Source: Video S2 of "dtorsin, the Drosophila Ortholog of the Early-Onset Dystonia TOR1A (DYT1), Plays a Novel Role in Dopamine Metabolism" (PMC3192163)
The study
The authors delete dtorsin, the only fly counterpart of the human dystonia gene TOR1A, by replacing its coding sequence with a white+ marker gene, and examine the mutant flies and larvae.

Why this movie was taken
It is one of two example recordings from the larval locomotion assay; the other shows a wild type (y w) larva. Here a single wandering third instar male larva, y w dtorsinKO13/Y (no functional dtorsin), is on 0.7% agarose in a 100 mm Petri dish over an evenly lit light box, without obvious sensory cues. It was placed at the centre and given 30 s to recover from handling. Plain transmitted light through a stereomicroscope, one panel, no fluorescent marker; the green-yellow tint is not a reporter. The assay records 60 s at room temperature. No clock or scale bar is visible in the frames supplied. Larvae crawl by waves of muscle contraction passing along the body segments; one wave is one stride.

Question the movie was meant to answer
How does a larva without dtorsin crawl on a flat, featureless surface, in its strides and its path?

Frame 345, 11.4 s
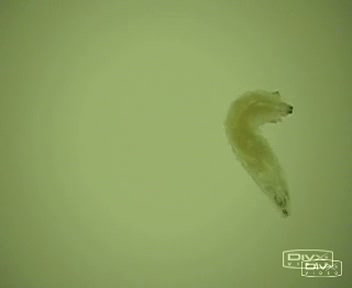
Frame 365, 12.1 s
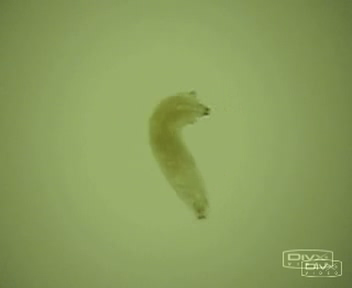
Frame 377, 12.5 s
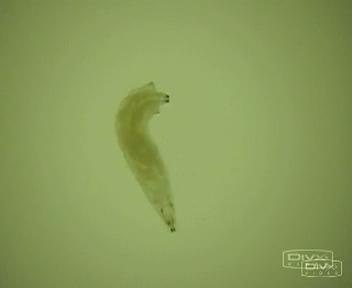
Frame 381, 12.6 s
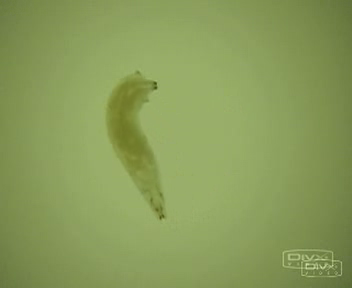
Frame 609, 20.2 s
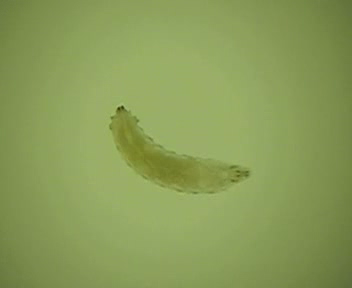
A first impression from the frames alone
Before each turn that can be checked, the tail ends up slightly behind its old position, along five different headings: a possible backward step. The contact sheets give tail positions before and just after five turns start: 6.8 vs 8.6 s, 15.4 vs 17.1 s, 24.0 vs 27.4 s, 32.6 vs 34.3 s and 53.1 vs 54.9 s. Each time the tail shifts away from the heading, by about 0.12, 0.03, 0.14, 0.04 and 0.05 body lengths (rough estimates). The larva faces five different ways, so one steady dish drift cannot explain a shift that always opposes the heading. My notes flagged some of these slips but could not separate them from dish movement; the direction test favours the larva. A short backward wave, or shortening of the front against a poorly gripping tail, could reset the body before one-sided contraction. The fifth turn is excluded because the dish moved. The three small shifts are near the measuring error.

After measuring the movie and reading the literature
Mutant larva slips backward as turns begin
In one fly larva lacking the torsin gene, the tail end moved backward by about 3 to 14 per cent of a body length around the start of all five large turns that could be checked; the movement is real, but whether it is a backward step or just the shortening body pushing its tail back is unsettled.

Three things could not be tested: the order of the muscle wave, movement relative to the agar (no marks visible), and a turning wild-type larva (its bend never passes 39 degrees).

What is seen, in one dtorsin-null larva, is that the tail end moves backward around the start of 5 of 5 large turns that can be checked. Following the dark posterior spiracles gives about 22, 4, 20, 6-7 and 10 pixels, or 0.14, 0.026, 0.13, 0.04 and 0.065 body lengths, along five headings. Jitter is below 0.4 px. Patches on the rear body also moved back in all five, but not in a quiet control. Backward runs above 2.5 px occurred eight times: six at the six turns (one spoiled by a dish move), two inside large bends.

Some measurements weaken this. Small drops of 1-2 px occur elsewhere, and the second turn's slip is no larger than mid-bend slips, so four of five stand out by size. A shifted-onset test favoured a link to turns (0.9-1.6%), but turns 1 and 3 lead it and turn 4 lost its sign in two of three windows. The slip overlaps the bend in three of five, so 'at' is fairer than 'before'.

The cause is inferred. In three turns (2 weakly, 4, 6) backward movement grows towards the front, and at 4 and 6 the head visibly pulls in. That fits a front withdrawal pushing back a poorly gripping rear. Bending adds to the front reading, as the quiet control shows, so this is moderate evidence.

Turns 1 and 3 differ. The tail moved about as far as the front, the middle least. In one step the tail shifted 11-13 px while the mid-body hardly moved, and at turn 1 the terminal segment protrudes and is set down further back. A dish nudge would move everything together, so it is unlikely. A backward step is possible for these two, but no head-first order was found.

The paper reports fewer strides and more turning; the passages read and Figs 2 and 5 show no such slip. The nearest paper opened describes touched larvae that retract their front and then turn. Left as new is only the measured tail shift at untouched turns in one mutant. Nothing links it to dtorsin. I score it a real but modest new case of known behaviour.

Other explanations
Backward step, at T1 and T3 only (2 of 5): about 30%. For: 20-22 px is at least one forward tail pulse (median 13, IQR 8-20). The tail is displaced 11-13 px in one step while the body at 65-90 px moves 5 px or less (frame 209) and 2-4 px (frame 773); at T1 the terminal segment protrudes and is re-placed. Against: no head-first order in half-displacement times, though 0.133 s sampling could miss a fast wave. T2, T4 and T6 are too small for a stride.
Dish movement: about 5% as the main cause at T1 or T3, under 3% for the set. Known hand moves at 4.1, 11.4 and 43.7 s show it happens. By eye, head and tail seemed to jump together at frames 773-777, but body patches between them moved only 2-4 px, against a rigid shift. Rigid inliers: 28-45% in the largest T1 and T3 steps, 37-88% in true dish moves except 28% at frame 121; the ranges overlap. Background correlation failed its positive control.
Tracking or heading error: under 3% for T1, T3, T4, T6; about 10% for T2.
A dtorsin effect: cannot tell (1 mutant, no wild-type turn).

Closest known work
Nearest: PMC2711092 (opened, passages). Pauses, turning and occasional backward crawling are normal, and its touch score includes larvae that retract anterior segments and then turn. Same withdraw-then-turn sequence; differs in being touch-evoked. Left as new: the measured tail shift at untouched turns in one dtorsin mutant.
PMC3156121 (opened, passages): turns begin with asymmetric contraction centred on A1; no tail shift in the passages read; reverse crawling and hunching listed as other programs.
PMC10586805 (opened, passages): spontaneous reversals are rare, commoner in calmodulin nulls; full reversals, not slips at turns.
PMC4446794 (opened, passages): pause turns and backward waves counted separately; robo mutants make more backward waves.
PMC6636753, PMC3748116, PMC6264072, PMC4434810: opened, passages; no such measurement seen.
PMC3631165: search result only, not opened.

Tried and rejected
Background phase correlation: returned zero in known dish moves, so uninformative.
Search for agar marks: none visible.
Geodesic tail end-points: jumped; replaced by dark-spot tracking.
Fixed-axis kymograph: mixed in sideways motion.
Single-patch gradients had suggested more motion in front in all five turns; repeating with about 14 patches per band did not support this at T1 and T3, and the quiet control showed bending contaminates the front band. Claim withdrawn for those two.
Half-displacement lags: no consistent order.
Rigid-fit inliers: ranges overlap with dish moves.
My eye reading of a whole-body jump at frame 773: not borne out by patches.
Wild-type control: no turn.

